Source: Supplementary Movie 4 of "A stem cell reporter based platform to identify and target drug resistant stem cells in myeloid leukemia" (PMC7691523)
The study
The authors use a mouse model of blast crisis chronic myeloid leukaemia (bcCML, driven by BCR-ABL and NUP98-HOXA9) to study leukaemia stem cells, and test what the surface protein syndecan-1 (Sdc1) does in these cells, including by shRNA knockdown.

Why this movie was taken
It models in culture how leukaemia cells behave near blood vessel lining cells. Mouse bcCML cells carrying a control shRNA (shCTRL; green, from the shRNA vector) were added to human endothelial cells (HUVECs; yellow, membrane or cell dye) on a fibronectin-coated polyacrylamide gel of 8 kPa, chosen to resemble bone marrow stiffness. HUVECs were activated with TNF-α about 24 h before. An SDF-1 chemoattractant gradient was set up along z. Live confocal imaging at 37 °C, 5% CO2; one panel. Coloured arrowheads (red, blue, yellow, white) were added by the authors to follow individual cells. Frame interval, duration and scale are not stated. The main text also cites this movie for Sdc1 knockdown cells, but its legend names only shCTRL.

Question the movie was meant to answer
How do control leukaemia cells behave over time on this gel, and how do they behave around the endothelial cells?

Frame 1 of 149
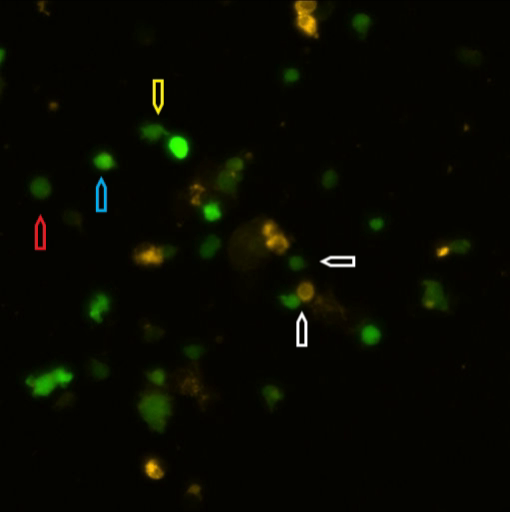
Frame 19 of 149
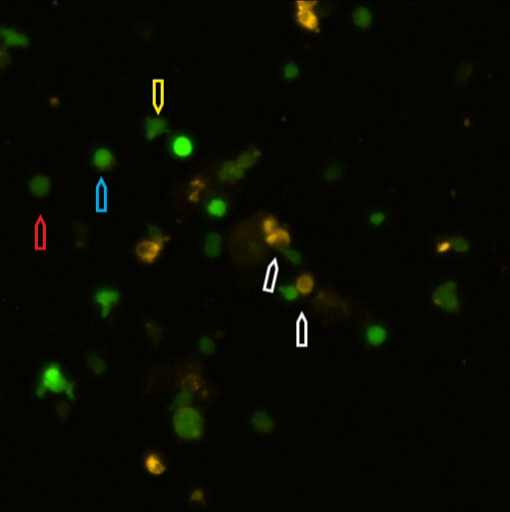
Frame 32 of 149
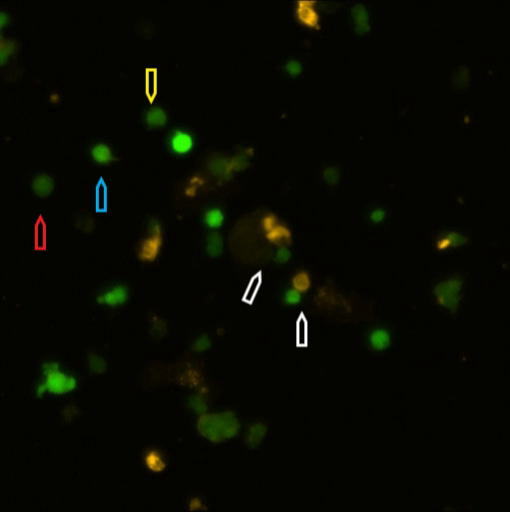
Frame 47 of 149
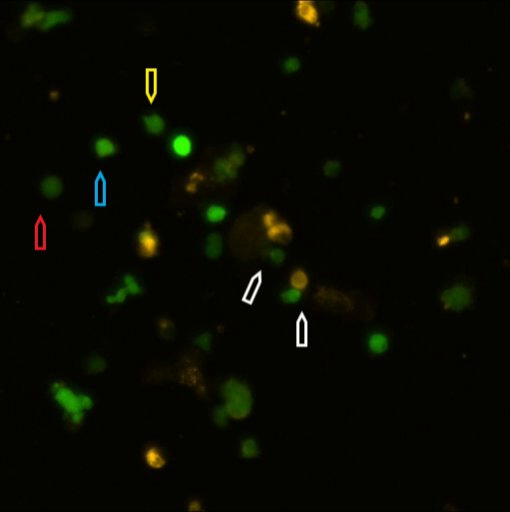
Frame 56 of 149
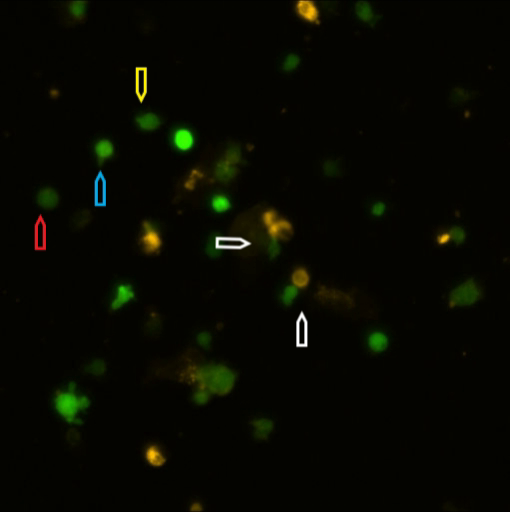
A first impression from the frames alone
A leukaemia cell travels round its HUVEC, and the HUVEC's long axis follows it. Frames: the dim partner starts beside the HUVEC (1), sits above it (26-43), is hidden or near the upper side (47-85), then passes the far side (94-102), the underside (110-111) and the opposite flank (115-144). When it lies above, the HUVEC is elongated vertically; when at the side, horizontally (94-106); when at lower right, diagonally (119-136). When the partner is barely visible (77), the HUVEC is round. Inference: the leukaemia cell pulls the HUVEC out along the contact axis while crawling round it, or the pair rotates as one adherent unit. The notes treat overlap, deformation and reappearance as separate events; one orbiting, force-bearing contact could join them. Identity is uncertain while the partner is hidden.

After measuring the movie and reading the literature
Leukaemia cell circles a rounded blood-vessel cell
In one culture movie a single leukaemia cell stays beside a rounded vessel-lining cell and wanders most of the way around it in about 25 minutes; the vessel cell's long shape pointed at it for part of that time, but this link was seen in only one of four pairs.

The question is whether a leukaemia cell really circles one strongly labelled HUVEC, and whether it pulls that HUVEC's shape round with it. No force was measured, and the link between shape and partner was found in only one of four pairs.

The circling is real. With the HUVEC's own signal subtracted, the dim leukaemia cell can be followed in 149 of 149 frames, with small steps and near-constant size. Where the first reader lost it, about frames 72-77, it overlies the HUVEC in projection, and its quick passage past the lower side in frames 107-115 is continuous. Its bearing changes by a net 288 degrees, with reversals, in about 25 minutes by the figure's time stamps. Three of four measured pairs show a net change of side above 90 degrees; the fourth is static. Only the focal pair comes near a full circuit.

The HUVEC's shape is linked to the partner only in part. Its long axis lies a median 22 degrees from the partner's bearing, above circular shifts and random-turning surrogates (p=0.008, or 0.017 after bleed correction). One isolated HUVEC keeps its axis within 6 degrees, so neither the stage nor the display makes the effect. But the link breaks. In frames 45-72 partner and axis turn in opposite directions, and in 106-115 the partner sweeps 147 degrees while the axis changes by 25 the other way. This argues against a rigid rotating pair. Frame-step coupling depends on threshold, the HUVEC does not move towards its partner, and the two other pairs in which the partner moved do not replicate the axis link.

The HUVEC carries its own thin protrusion, sometimes beside the leukaemia cell and, in frames 60-70, away from it. The HUVEC may therefore be reaching out by itself. Pulling remains possible, most plausibly in frames 115-135, but cause and mechanism are untested.

The source paper reports long contacts and plots their duration (Fig. 7e-g), but the passages and figures examined do not describe circling or HUVEC shape, and Fig. 7f appears to crop out the focal pair. T cells on astrocytes already show scanning, oscillating round an anchor and deforming the partner. What is left as new is a near-complete circuit of one rounded, perhaps unhealthy HUVEC.

Verdict: a sound single orbit, an intermittent and unreplicated shape link, and an open force claim needing z-stacks, a nuclear marker, traction maps and more pairs.

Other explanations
The percentages overlap, because several rivals address only the axis.
1) Leukaemia cell pulls the HUVEC out. For: alignment; elongation rises with centre separation (Spearman 0.51), though a longer HUVEC also puts its neighbour farther away; alignment a little better when the axis lags (0.42 at +6 frames, 0.31 at -6). Against: decoupled epochs, no HUVEC movement to the partner, non-robust step coupling, no replication in other pairs. About 15%.
2) Pair rotates as one rigid unit. For: frames 1-45. Against: opposite turning in 45-72 and the 106-115 passage. About 5% for the whole movie; short shared rotations remain possible.
3) HUVEC swings its own protrusion and the partner perches on or follows it. For: axis turns fairly steadily from about 5 to 200 deg by frame 110 despite partner reversals; protrusion without the partner in 60-70. Not separable from intermittent coupling in one plane. About 35%.
4) Axis link is coincidence of two slowly turning angles in a selected pair. Surrogate p=0.008-0.017, one of four pairs. About 25%.
5) Different leukaemia cells in turn: under 5%.
6) Drift, bleed-through or threshold: under 2% for the orbit, about 5% for the alignment.
7) Yellow object is a dying or detached HUVEC, moved passively. Its small size fits; untested, could coexist with any of the above.

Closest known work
Nearest opened: PMC8100528 (passages), human CD8 T cells on astrocytes: "scanning" cells crawl over and under them, "dancing" cells oscillate around an anchored contact, "poking" cells deform the astrocyte membrane. Same: mobile sustained contact and partner deformation. Different: T cells and spread astrocytes. Left as new: only a near-complete circuit of a rounded HUVEC by one leukaemia cell (1 of 4 pairs), with a part-time axis link.
PMC7691523 (source, opened): same movie, reports long association only.
PMC12238381 (passages opened): healthy progenitors and AML cells with stromal cells or HUVECs in microwells or chips; scores centrosome polarity of the blood cell, not orbiting or endothelial shape in the passages read.
PMC10259515 (not opened, abstract): sibling hair cells rotate up to 180 deg as a pair; same geometry, but homotypic and in tissue.
PMC5321563 (not opened, abstract): lymphocytes enter and crawl within liver endothelial cells.

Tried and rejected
First partner tracker jumped to the bright neighbour at frame 109 and was replaced by a masked one. Frame-step turning correlation, strong at the lowest threshold (r 0.41; 0.69 when elongated), failed under bleed correction with higher thresholds: not used. HUVEC movement towards partner: none. Lower white pair: at low threshold axis and bearing both turned about 122-124 deg, but at half-maximum the cell is almost round (1.18) and the score (0.32) is below its null maximum (0.81): not a replication. Upper pair, a yellow clump whose tracked outline changes abruptly: -0.39. Right pair: aligned but static (0.87); its first tracking attempt failed. Movie 1: no usable pairs.

